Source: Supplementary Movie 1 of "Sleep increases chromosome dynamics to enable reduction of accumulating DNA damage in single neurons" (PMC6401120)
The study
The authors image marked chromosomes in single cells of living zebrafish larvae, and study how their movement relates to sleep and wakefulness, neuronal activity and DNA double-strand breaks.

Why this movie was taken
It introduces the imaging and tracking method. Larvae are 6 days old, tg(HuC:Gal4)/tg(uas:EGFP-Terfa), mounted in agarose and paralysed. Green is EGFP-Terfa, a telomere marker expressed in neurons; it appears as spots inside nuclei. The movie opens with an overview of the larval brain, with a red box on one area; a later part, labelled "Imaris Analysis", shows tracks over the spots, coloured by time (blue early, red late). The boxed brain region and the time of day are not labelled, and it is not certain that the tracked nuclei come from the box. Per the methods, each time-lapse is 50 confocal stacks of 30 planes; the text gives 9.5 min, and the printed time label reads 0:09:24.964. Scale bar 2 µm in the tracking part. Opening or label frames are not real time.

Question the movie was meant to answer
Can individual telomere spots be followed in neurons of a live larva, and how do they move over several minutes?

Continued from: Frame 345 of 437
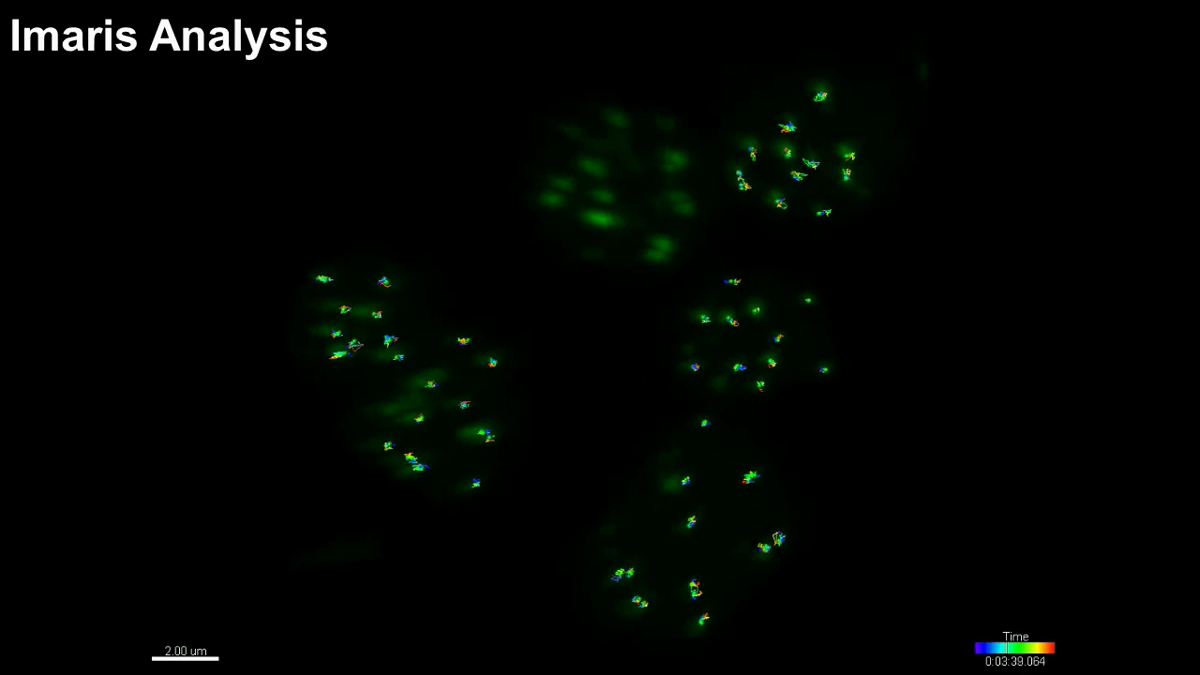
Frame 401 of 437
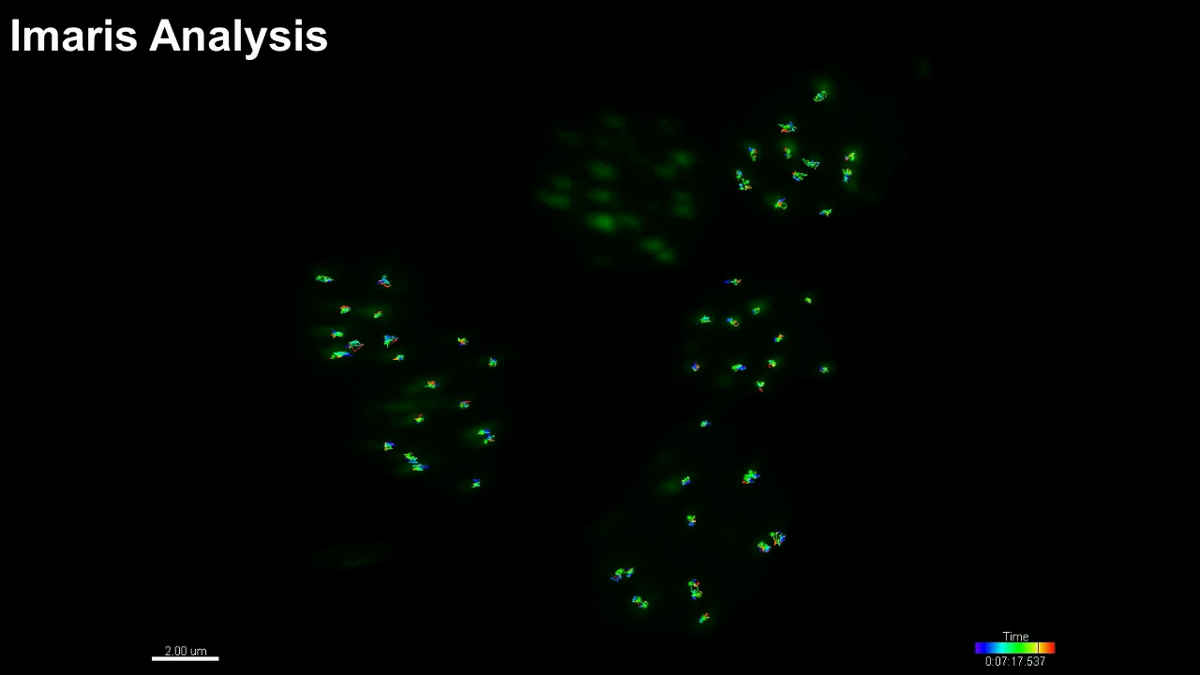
Chromosome ends in the untracked round nucleus mostly hover for about three minutes, then rearrange sharply in the last half minute or so. The lower-right telomere pair, steeply stacked until then, swings oblique and opens. The broad right-flank signal resolves into two, so its earlier convergence was another reversible overlap. The upper right-flank telomere and one nearer the upper left each step about 0.3 µm rightward. Beside the brightest lower signal, a shoulder that came and went becomes a separate spot, so that signal probably held several telomeres.

The top telomere does not share the rightward step, so a simple turn fails; deformation or tilt combined with tethered chromatin motion fits better. This burst of motion, large compared with many full tracks, shows how identities could be lost here.

In the other five nuclei, telomeres stay within their track territories, extending confinement past seven minutes. Fainter signals there also dim, favouring some bleaching over depth movement alone.

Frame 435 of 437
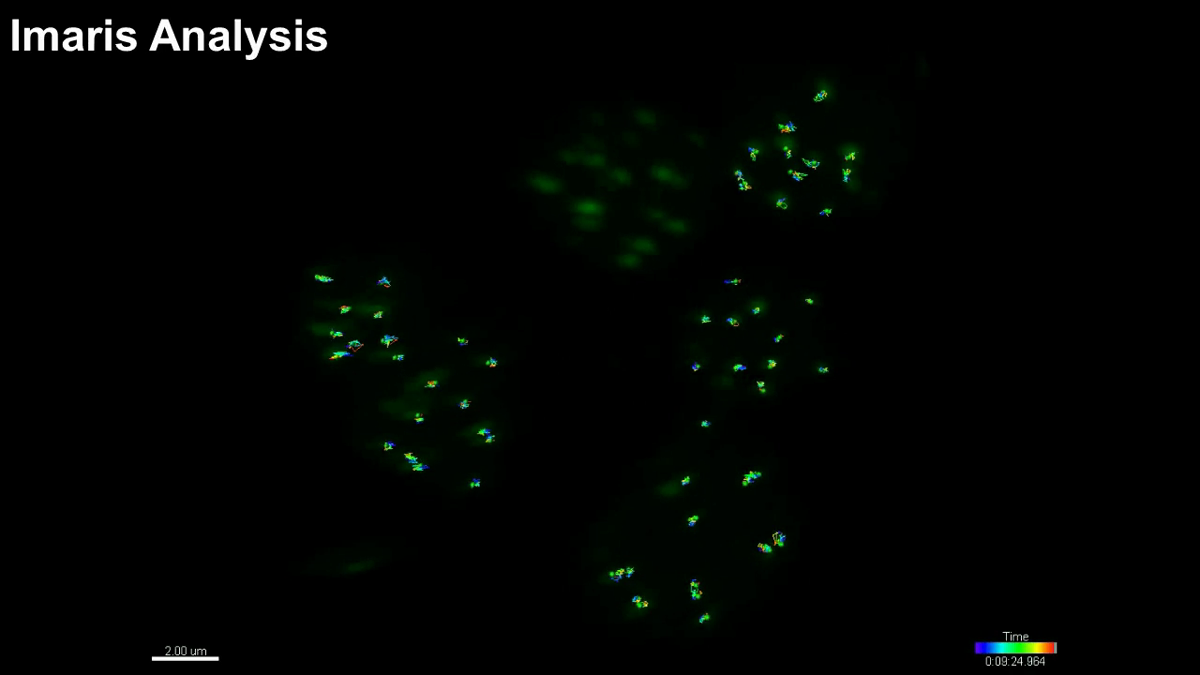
The untracked round nucleus turns clockwise as a unit for about a minute, then mostly stops. Its upper telomere moves roughly 1 µm rightward, the right flank descends, the bright lower signal and lower pair move leftward and the left flank rises. My last note's doubt about a turn therefore applied only to the preceding burst. This is almost certainly the turn I described before the tracks appeared, now replayed obliquely, rather than a second event: the sequence of rearrangements matches step for step if the close-up began at about 1 min 21 s, which dates the turn to roughly 7 min 20 s to 8 min 40 s. Neighbouring nuclei hold still, so its cause is probably local, perhaps cytoskeletal.

In the last minute, chromosome ends rearrange locally: the bright lower signal splits into two, and the lower pair, which had merged, reopens with its tilt reversed.

Tracked telomeres in the other five nuclei stay within their small territories to 9 min 25 s. Single spots can thus be followed there, but uncorrected nuclear rotation would pass for high telomere mobility.

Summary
Neurons of the 6-day-old larva express EGFP-Terfa, a TRF2 fusion that binds telomere repeats and so marks chromosome ends. The opening overview (frames 1 to 92) is a still and shows labelled neurons from forebrain to spinal cord. From frame 93, six interphase nuclei resolve into roughly ten to twenty clear spots each, sampled about every 11.5 s. Telomeres jostle within small neighbourhoods, and close neighbours repeatedly merge and part, as expected if elastic chromatin tethers restrain thermal and probably ATP-dependent motion. Whole nuclei add a second layer: the upper-right one rocks by 3 to 4 degrees (frames 165 to 201), and the round one turns clockwise by about 20 degrees (frames 237 to 265), then swings back a few. All six share a slow drift of about 0.4 µm and lose about a third of their signal at similar rates, which fits bleaching.

The tracking part (frame 287 onward, clock 0 to 9 min 25 s) replays the same recording obliquely; the close-up corresponds to the clock from about 1 min 21 s. Telomeres in five nuclei stay within compact territories, mostly 0.2 to 0.5 µm wide in nuclei about 4 to 5 µm across. The turn of the untracked round nucleus seen here, after seven minutes, is the one in the close-up, and carries one upper telomere about 1 µm.

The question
The movie answers the question partly. It shows clearly that bright telomere spots can be followed in neurons of a live larva: spot patterns persist from frame 93 to 286, and about fifty tracks in five nuclei span 9 min 25 s (frames 287 to 437). Over those minutes, telomeres wander locally, often crossing their own paths, and none crosses its nucleus. In three of the tracked nuclei, once drift is subtracted, persistent spots stray only about 0.15 to 0.3 µm (r.m.s.) in nearly eight minutes.

Individual identity is less secure. Some spots hold several telomeres, neighbours merge, dim spots fade, and the round nucleus has no tracks. All tracks are drawn in advance. Shared drift has evidently been removed in the tracking view, but the round nucleus still turns there, distances are projected and the method of correction is not stated, so true chromatin mobility is only roughly measured. Nothing shows sleep state, neuronal activity or DNA breaks.

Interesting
1. The round nucleus turns alone, by about 20 degrees (frames 237 to 265), while the nuclei below it turn by less than one. Local cytoskeletal pulling could drive this. Left uncorrected it would inflate telomere mobility: for the few spots followed throughout, apparent displacement over nearly eight minutes falls from roughly 0.7 to 0.25 µm once rotation is removed. I am sure of the turn, not its cause. A nuclear-envelope marker, rigid-body registration and disruption of LINC complexes or microtubules would test it.

2. Each nucleus shows far fewer spots than the 100 telomeres expected in a diploid zebrafish cell, and many bright spots split and rejoin. Telomeres may cluster transiently, but overlap in depth or undetected dim ends could explain both. I am moderately sure that some spots are multiple. Telomere FISH with super-resolution, and 3D distances over time, would test this.

3. The bottom nucleus is larger, with dimmer spots and a diffuse haze (frames 93 to 286). It could belong to another neuron type or maturation stage, or contain less telomere-bound reporter; depth may contribute. Confidence is low. Cell-type markers, a DNA stain and FRAP of bound and free reporter would help.

